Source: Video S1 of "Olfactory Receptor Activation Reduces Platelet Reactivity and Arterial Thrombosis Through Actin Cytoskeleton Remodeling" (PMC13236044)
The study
The authors screened for non-odorant compounds that activate OR2L13, an olfactory receptor found on human platelets, and test what one of them, CCF0054500, does to platelets, clotting and thrombosis. The mouse counterpart of the receptor is Olfr168.

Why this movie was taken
It belongs to a laser injury test in living FVB/NJ mice. Before imaging, mice received vehicle or CCF0054500 (5 mg/kg intraperitoneally, daily for 3 days). A cremaster arteriole wall is injured with a laser and filmed by intravital microscopy. Green reports platelets and red reports fibrin, overlaid on a grey transmitted-light view of the vessel and surrounding tissue. There is a single panel. The two videos show one treatment each; this file is probably the vehicle-treated mouse, but no label in the frames confirms it. No clock or scale bar is visible in the first and last frames, and the frame interval is not stated.

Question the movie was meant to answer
After laser injury, do platelets and fibrin accumulate at the vessel wall, and if so where, when and how much?

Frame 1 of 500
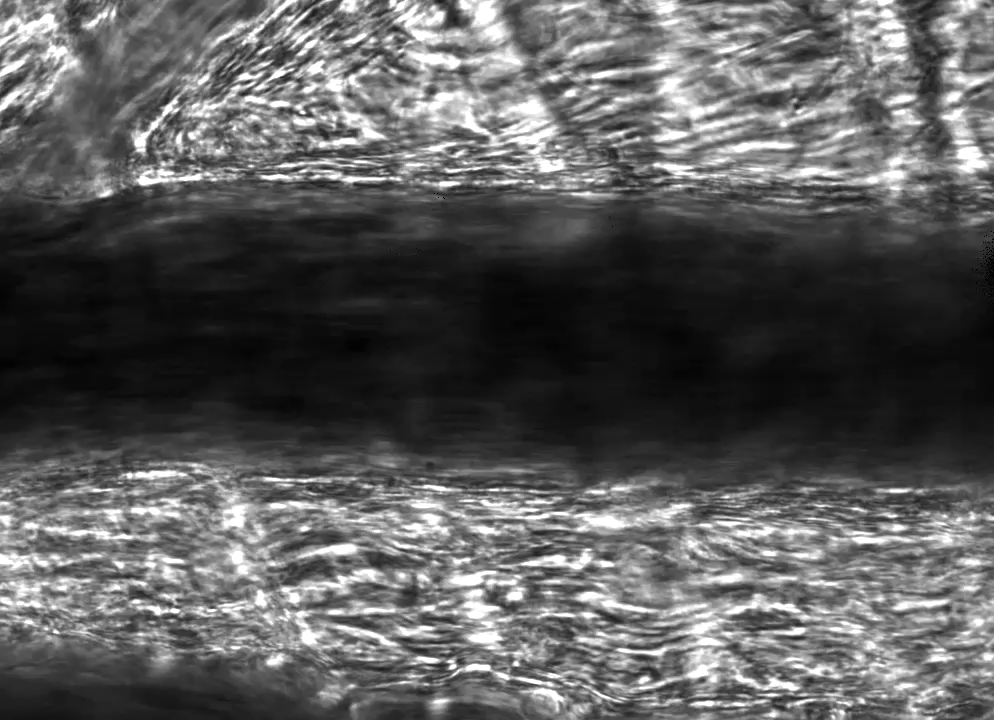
The arteriole is still in its resting, non-thrombotic state: neither the platelet nor the fibrin marker rises above background along its wall or in the lumen. Red cells packed in the lumen absorb the transmitted light, so the blood column is dark between two fairly smooth walls, and its faint lengthwise streaks fit moving blood, though one frame cannot prove flow. Textured cremaster muscle and connective tissue surround it, and another dark band at the tissue edge is probably a second vessel.

In a healthy arteriole, endothelial cells keep passing platelets quiet with nitric oxide and prostacyclin, and restrain coagulation through thrombomodulin and heparan sulphate. Laser injury is known to activate or damage endothelium and expose tissue factor. The thrombin that follows cleaves fibrinogen to fibrin and activates platelets through their PAR receptors (PAR3/PAR4 in mice), while ADP and thromboxane recruit more platelets and integrin αIIbβ3 links them together.

The experiment asks whether activating Olfr168, the mouse counterpart of platelet OR2L13, changes this response. This animal is probably the vehicle control, so it should show the undamped reaction. No wall lesion is identifiable yet, so the frame most likely precedes injury or catches it before any detectable accumulation.

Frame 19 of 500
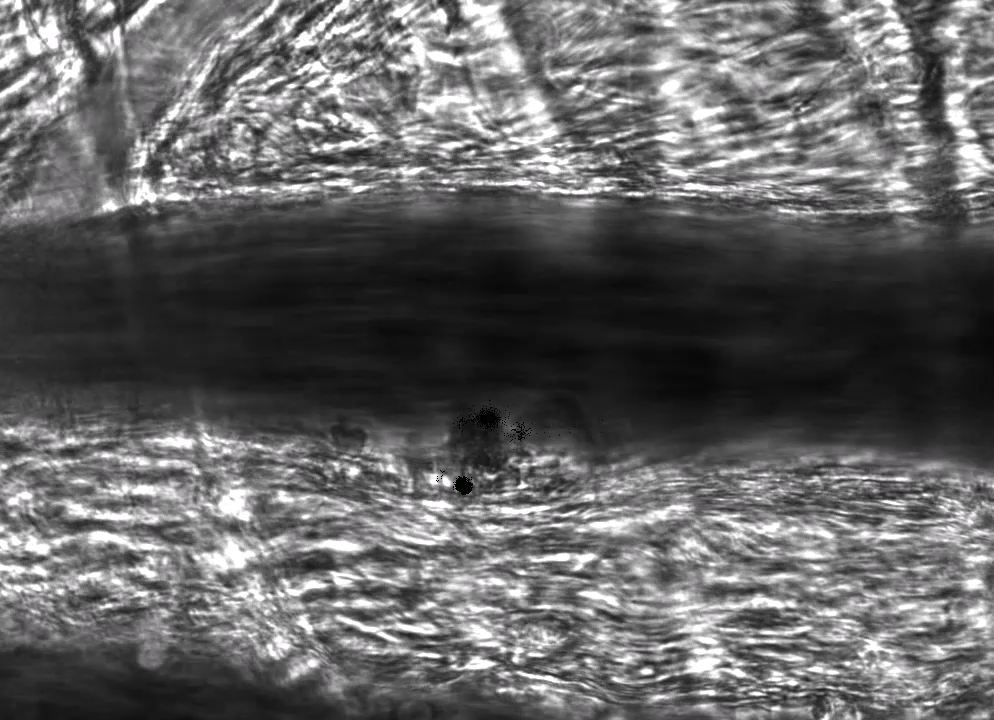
The laser has now injured the arteriole, and the vessel is constricting. The smooth wall becomes disrupted within a single frame, at frame 11, and by frame 19 dark, granular material and a faint rounded outline project into the lumen. This is probably damaged or swollen endothelium with the first adherent cells, though unlabelled debris or a small vapour bubble is possible. A compact dark spot at the wound base from frame 15 carries a hint of platelet marker at frame 17, too weak and brief to show adhesion.

The blood column narrows from frames 11-12, with both walls moving inward. By frame 19 the two flanks have lost roughly 15-20% of their resting width, while the injured segment changes less. Opposed movement favours smooth muscle contraction over tissue drift, although focus shifts too. Contraction that starts within a frame or two of injury, before any platelet mass exists, probably reflects direct injury to the wall or loss of endothelial nitric oxide; thromboxane from activated platelets could add to it later.

Neither platelets nor fibrin rise convincingly yet, so structural injury precedes measurable thrombus. Persistent lengthwise streaks suggest blood still flows past, able to deliver platelets.

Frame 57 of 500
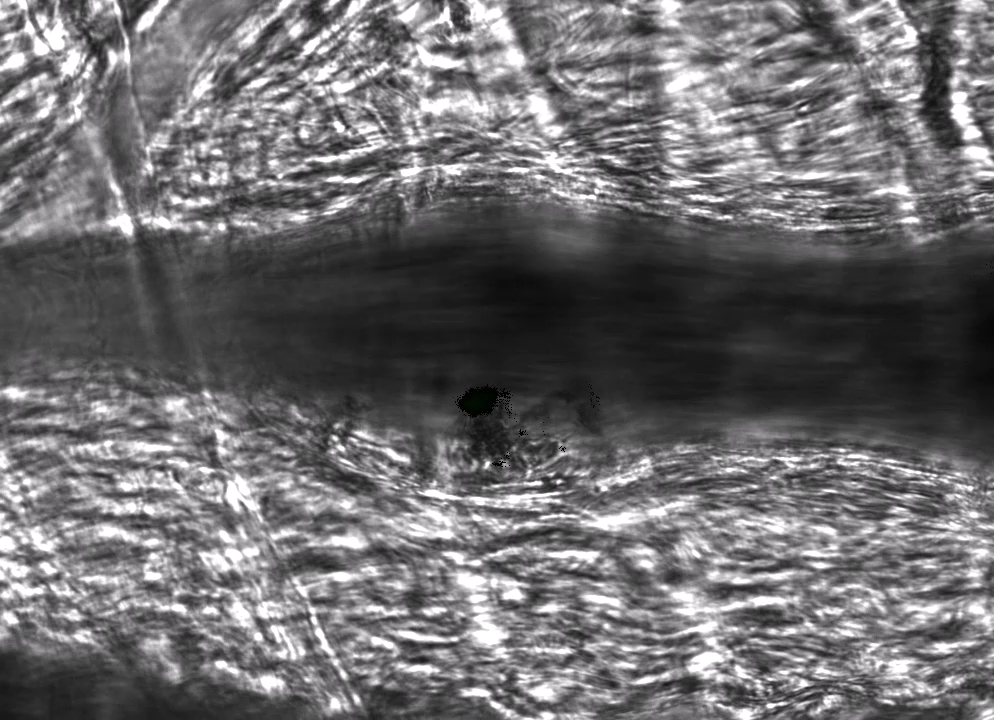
The arteriole is now strongly constricted, but not at the wound. Both walls move inward on either side of the lesion, almost all of it by about frames 31-37, when one flank has lost nearly 40% of its resting width and the other about a quarter; afterwards the flanks barely change, apart from slow further narrowing close to the wound. The injured segment stays wider, and its opposite wall bows outward relative to the flanks. Smooth muscle upstream and downstream is probably contracting, while muscle hit by the laser may be unable to. On the more constricted side the blood column becomes much paler and a crossing tissue fibre shows through, consistent with a thinner layer of red cells, though focus also contributes. Lengthwise streaks persist, suggesting continued flow.

A compact patch forms on the lumen-facing tip of the lesion by frame 38, and its faint platelet-marker tint probably marks the first platelets adhering there. The patch is brightest near frame 41 and then holds or weakens slightly; a small extension along the vessel appears only at frames 56-57. Adhesion has begun but is not yet building. No fibrin is detectable, so this does not yet show appreciable clotting.

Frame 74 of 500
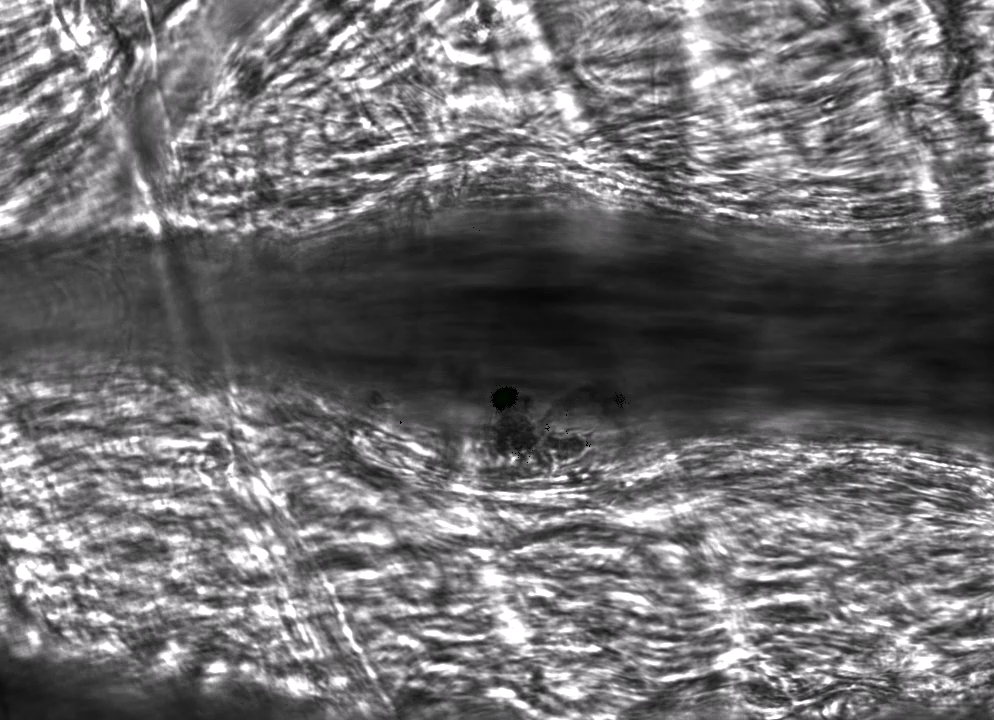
The first platelet deposit is anchored but not growing. The patch on the lesion's lumen-facing tip shrinks slightly by frame 60, extends a tail along the vessel between frames 63 and 68, with a thicker outer end at frame 67, then loses it by frame 71, leaving a compact core at frame 74 no brighter than before. The core shifts with the surrounding tissue, so it is attached to the wall.

Newly arriving platelets are probably held only loosely, and flow strips them away before αIIbβ3-fibrinogen links strengthen. In other laser-injury studies, a loosely packed outer layer often sheds from such deposits. No detached piece is seen leaving, however, and the tissue shifts and refocuses over frames 56-66, so focus or overlay threshold could produce part of the change in so faint a marker.

Fibrin remains undetectable. The constricted flanks and wider injured segment hold nearly steady, so contraction has largely plateaued, and persistent streaks fit continuing flow. Fleeting specks near the opposite wall do not establish a second deposit.

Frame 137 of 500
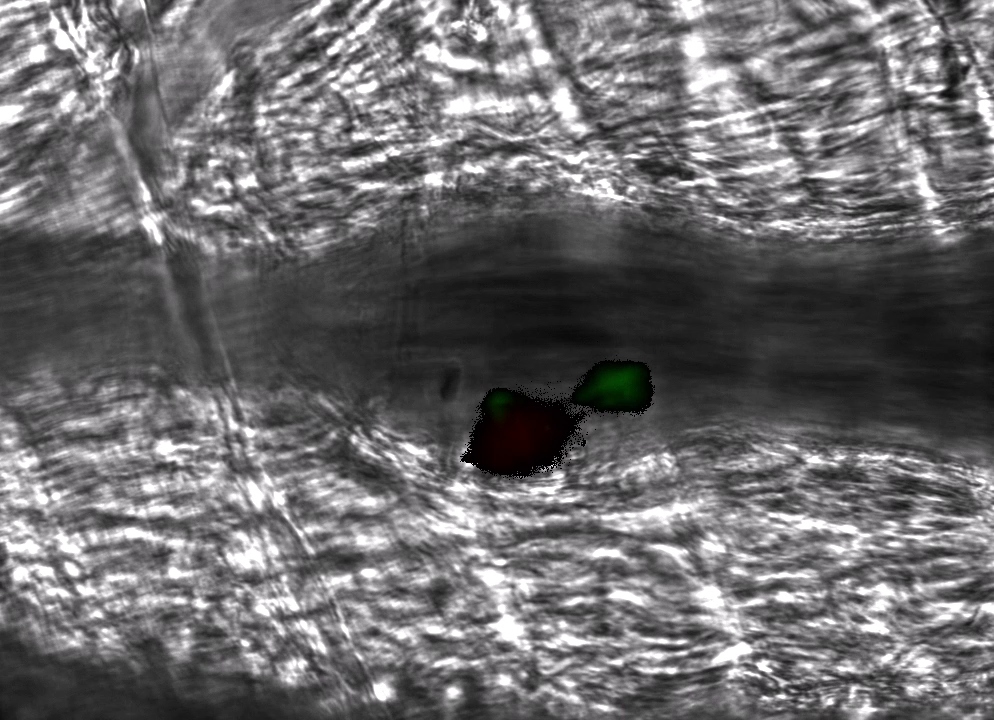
The injured wall is now generating fibrin, so coagulation has caught up with platelet adhesion. Fibrin signal first appears at the lesion's base by about frame 85, barely above background, and then widens and brightens steadily to frame 137. It sits on the wall side, with the first platelet cluster still small at its lumen-facing tip. This layout suggests tissue factor in the damaged wall drives local thrombin production, while platelets collect where blood passes. Injury autofluorescence could contribute, but continued growth favours fibrin.

A second platelet cluster forms farther along the lesion, at the lumen-facing edge of the rounded outline that has projected from the wall since the injury, which is probably a lifted or swollen piece of wall. Platelet signal there comes and goes between frames 80 and 110, as if early arrivals were repeatedly lost, persists from about frame 115, and enlarges sharply between frames 127 and 137, outgrowing the first cluster. Fibrin is not evident in it, so thrombin, ADP or thromboxane may be recruiting platelets beyond the fibrin-rich base. Persistent streaks suggest continuing flow, and the lumen remains largely open.

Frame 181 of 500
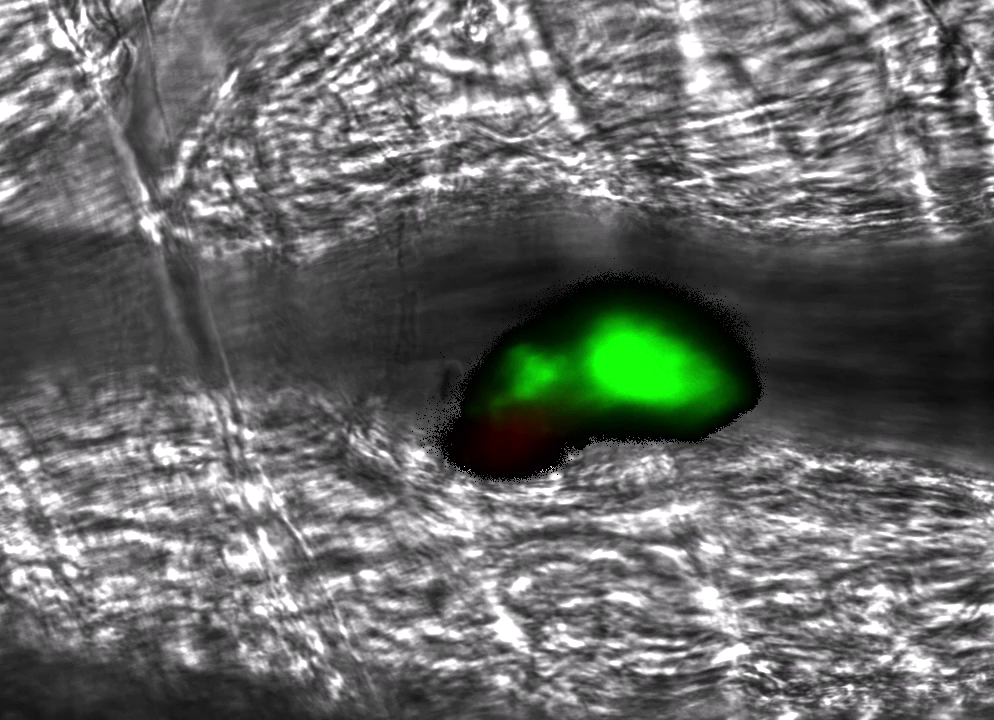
Platelet recruitment has become self-amplifying: total platelet signal rises more than thirtyfold between frames 137 and 181, far outpacing the loss suspected earlier. The second cluster enlarges and brightens without visible retreat, while the smaller first cluster catches up after about frame 159. The faint margins of the two meet between frames 152 and 159, but their dense parts stay separate. ADP, thromboxane and thrombin are probably activating arriving platelets, with αIIbβ3 linking them. The brightest region is saturated, so its true platelet density cannot be read.

The mass grows mainly into the lumen and along the vessel away from the fibrin. Its tapered far end suggests that side is downstream, where slower flow behind the bulge may favour capture. It now appears to span more than half the lumen, though blur exaggerates this; streaks beside it suggest blood still passes.

Fibrin also keeps accumulating at the injured wall, roughly doubling in signal and spreading slightly in both directions along it. Coagulation therefore continues through the platelet surge, but the two occupy different places: no fibrin is detectable in the growing platelet core.

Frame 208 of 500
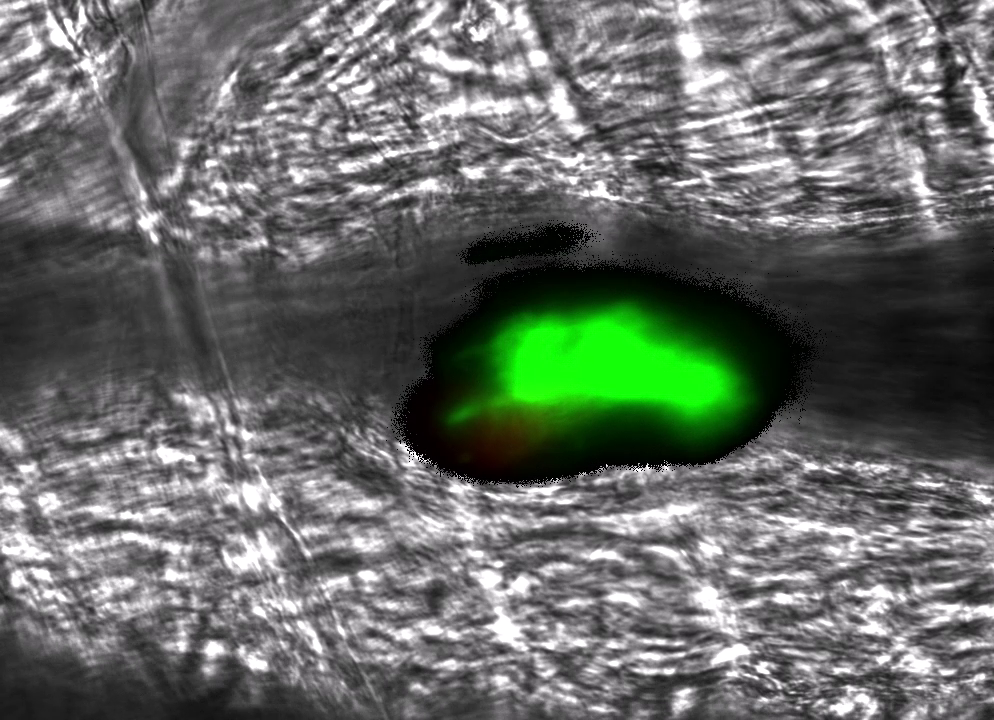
The platelet mass is now consolidating as well as extending, as recruitment fills the gap between its two dense parts. The smaller cluster above the fibrin brightens and thickens from about frame 190, and by frame 208 the cleft has nearly closed into one saturated core. Platelets in the cleft are probably sheltered from flow, which would retain ADP and thrombin and favour αIIbβ3 bonding, although saturation prevents any reading of packing.

By frame 195 a thin platelet strand also lines the lumen-facing edge of the fibrin, reaching toward the presumed upstream end. Injured endothelium there is probably capturing platelets, so growth is no longer only downstream. Fibrin beneath the strand gains as well: its signal rises by roughly 70% over this interval and its upstream edge advances along the wall, so thrombin is probably still being produced there and is extending the fibrin against the flow direction.

Weak signal near the opposite wall at frame 208 could be passing platelets or a small aggregate, but a single appearance does not show embolisation or a second deposit. The remaining channel looks narrower, though glow exaggerates this.

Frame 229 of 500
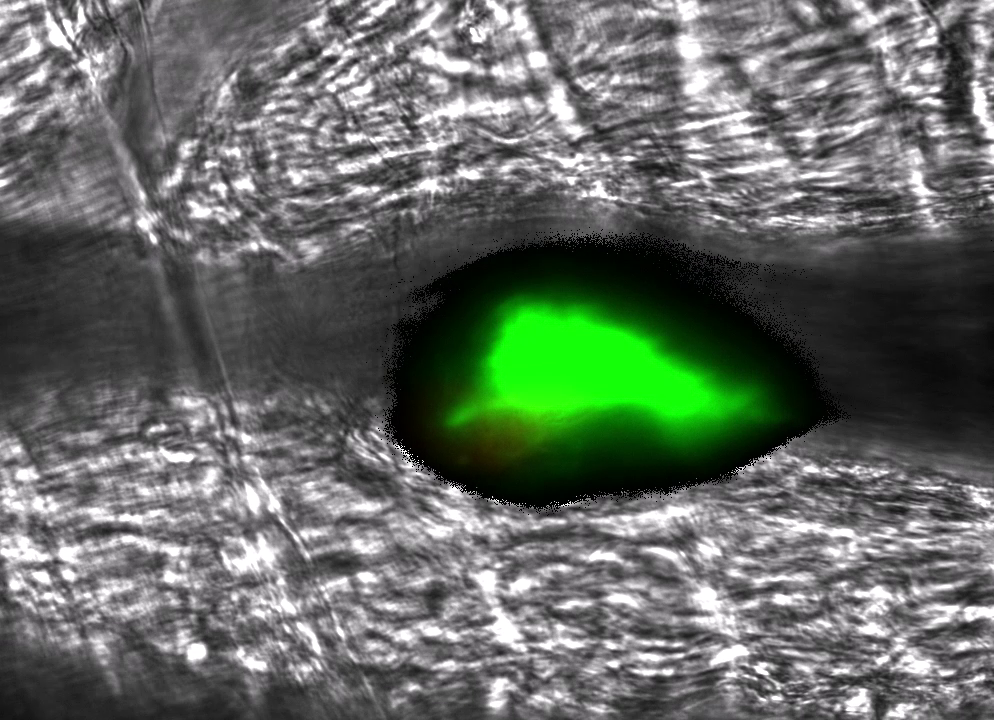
The thrombus is being reshaped by capture at one end and probable loss at the other. Its platelet core extends toward the presumed upstream end and its crest shifts the same way, so the mass becomes blunt there, probably because arriving platelets meet that face first and bind platelets already activated by thrombin and ADP.

The presumed downstream end swells into a rounded lobe by frame 215, which persists through frame 222, then slims to a tapered tail by frame 229. Flow is probably stretching or stripping loosely bound platelets there, although contraction of the aggregate or a focus change could also contribute, and no departing fragment is seen. The wedge shape supports the inferred flow direction.

Fibrin continues to build at the injured wall, more slowly in brightness, but its upstream edge advances well beyond any tissue drift, beneath the persistent platelet strand. The weak signal near the opposite wall at frame 208 is gone in the next frame, which favours passing platelets over a second deposit. A narrow, paler channel still separates the mass from that wall.

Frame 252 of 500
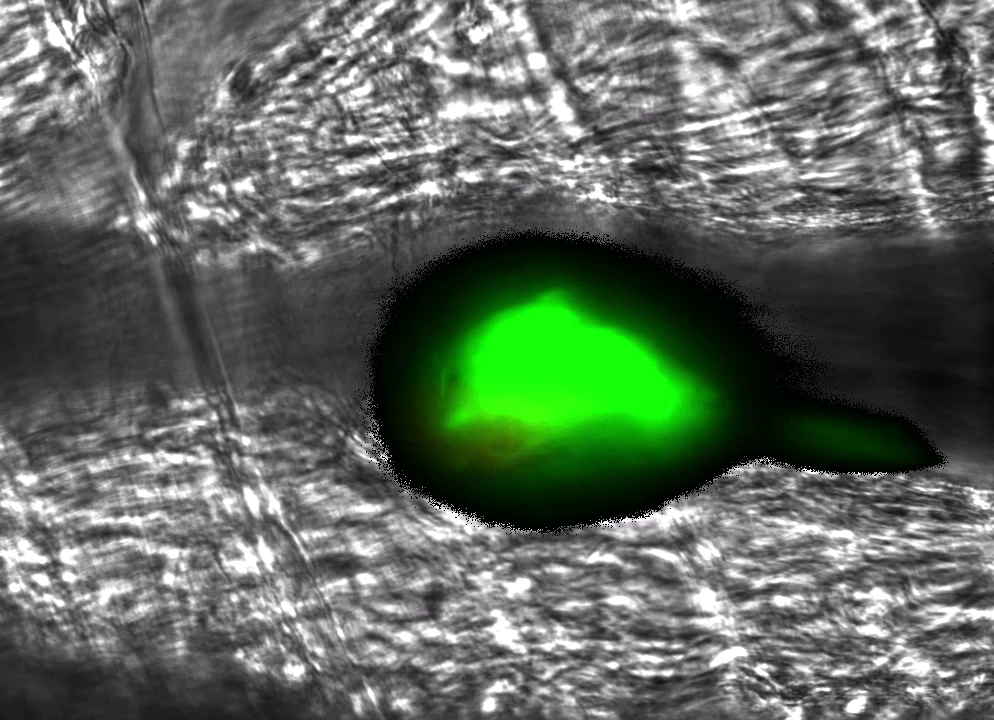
The thrombus is still capturing platelets on its upstream side while shedding them downstream. Its dense core advances upstream and fills the angle between itself and the thin strand over the fibrin, turning a wedge into a broader dome by frame 252. Platelets meeting this face probably bind those already activated by thrombin and ADP.

At the opposite end, a short tail with a brighter tip is drawn out at frames 240-241. At frame 242 the tail is gone and a separate platelet patch lies well along the injured-side wall, which fits a fragment breaking off and being carried away. A much longer, dim streamer lies along that wall at frame 252, as the dense core's downstream tip retracts slightly; its brighter part is separated from the mass by a faint neck, so it is probably another strand being released or an aggregate blurred by motion. The fragment's position confirms that this end is downstream.

Fibrin keeps spreading upstream along the injured wall and brightens modestly at its base, but none is detectable in the downstream fringe. Platelets there are therefore probably held by platelet-platelet bonds alone, which may explain why they come away.

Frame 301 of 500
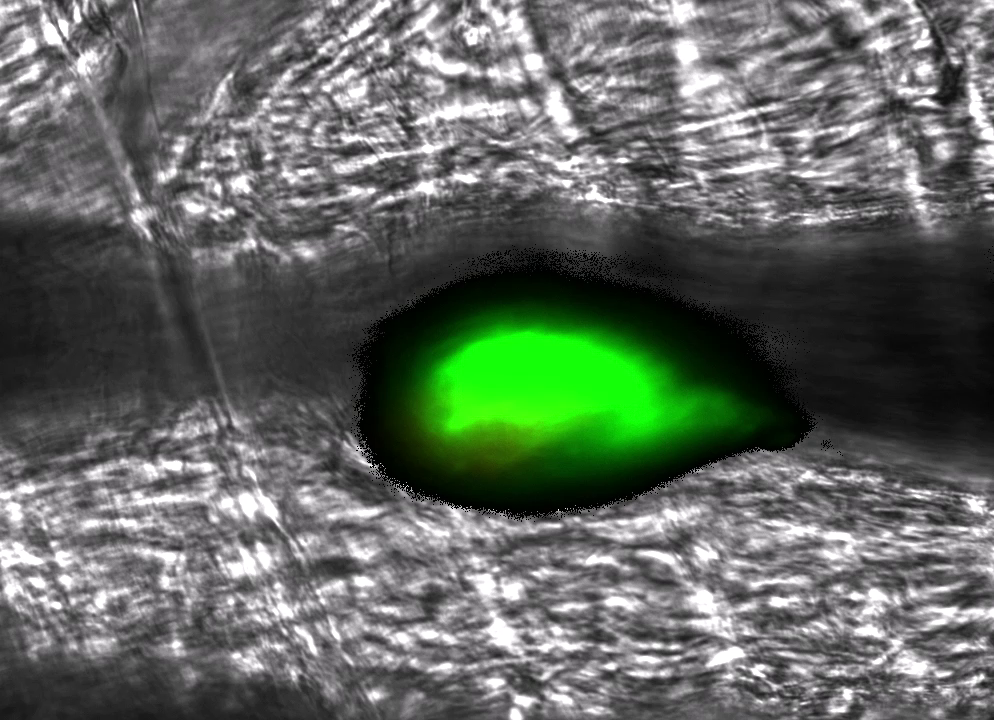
The platelet mass reaches its peak and then begins to shrink, while fibrin goes on accumulating. Total platelet signal is greatest at about frames 273-282 and falls by roughly 15% by frame 301. The pointed crest is gone by frame 260, leaving a flat top that roughly holds through frame 285 while the dense core creeps upstream; by frame 301 that top has sunk into a lower dome, and the channel beside the opposite wall looks wider. Flow could be stripping loosely held outer platelets, while actomyosin pulling through αIIbβ3 could compact the core; saturation hides packing, so the two cannot be separated. Rapid growth, then shrinkage, then stabilisation is the known course of non-occlusive thrombi, and modelling attributes the shrinkage to exhausted ADP stores in core platelets [PMC13004377].

The long downstream streamer is gone at frame 253, which favours release or a passing aggregate over a stable tether. A shorter, dim tail forms by frame 293 and lengthens by frame 301 as the core's downstream tip retracts, so platelets there are probably being drawn out again.

Fibrin brightens at the wound base and its upstream edge creeps farther along the wall, so thrombin production probably outlasts net platelet recruitment. The vessel upstream is also slowly widening again, so its constriction is relaxing.

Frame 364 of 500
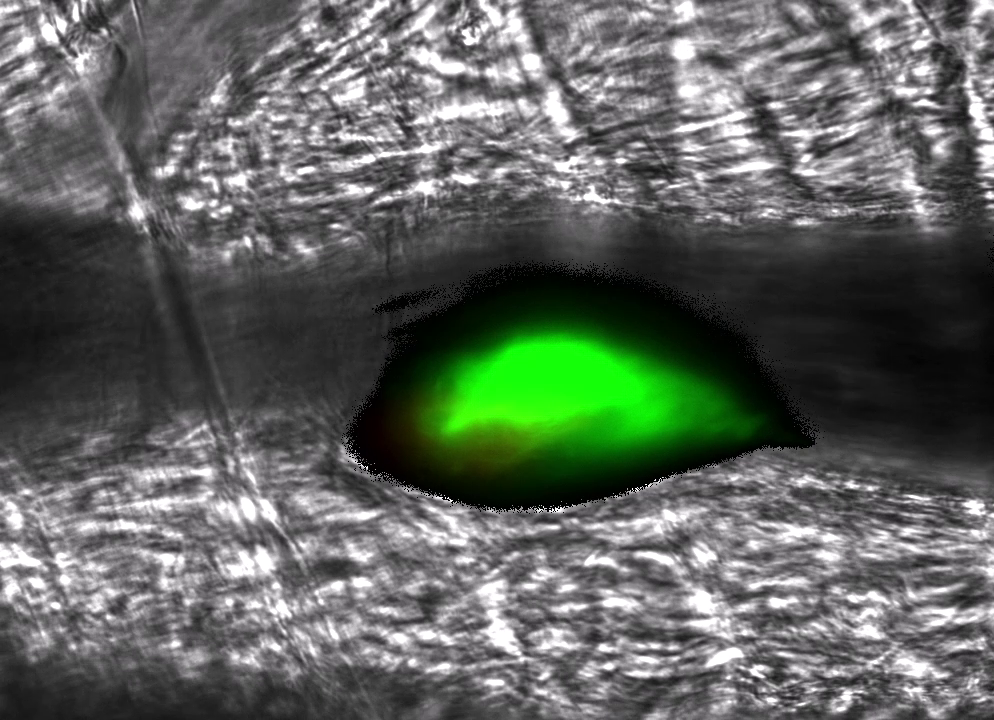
The thrombus is now losing platelets, partly as fragments that can be followed leaving it, while fibrin still spreads. The dense core narrows: by about frame 343 its blunt upstream shoulder has become a slope, and by frame 364 its crest sits farther downstream, reversing the upstream advance that lasted to frame 301. Flow is probably eroding platelets there as agonist supply wanes, although compaction or bleaching could contribute; bleaching alone would not readily shift the crest.

At the downstream tip a small platelet aggregate is already separate at frame 305 and creeps away along the injured-side wall, frame after frame, until it fades near frame 344, about half a resting vessel width from where it began. A second separates from the tail at about frame 343 and follows the same path to about frame 355. Movement this slow in flowing blood suggests aggregates rolling on or loosely tethered to the endothelium, not carried freely. The tail itself shortens by frame 311, gains a brighter tip at frame 353, then blends into a broader fringe.

Fibrin advances farther upstream along the wall, well beyond tissue drift and into places where platelet signal is faint and falling, so this is probably new deposition. The flanks continue to widen, so constriction is relaxing.

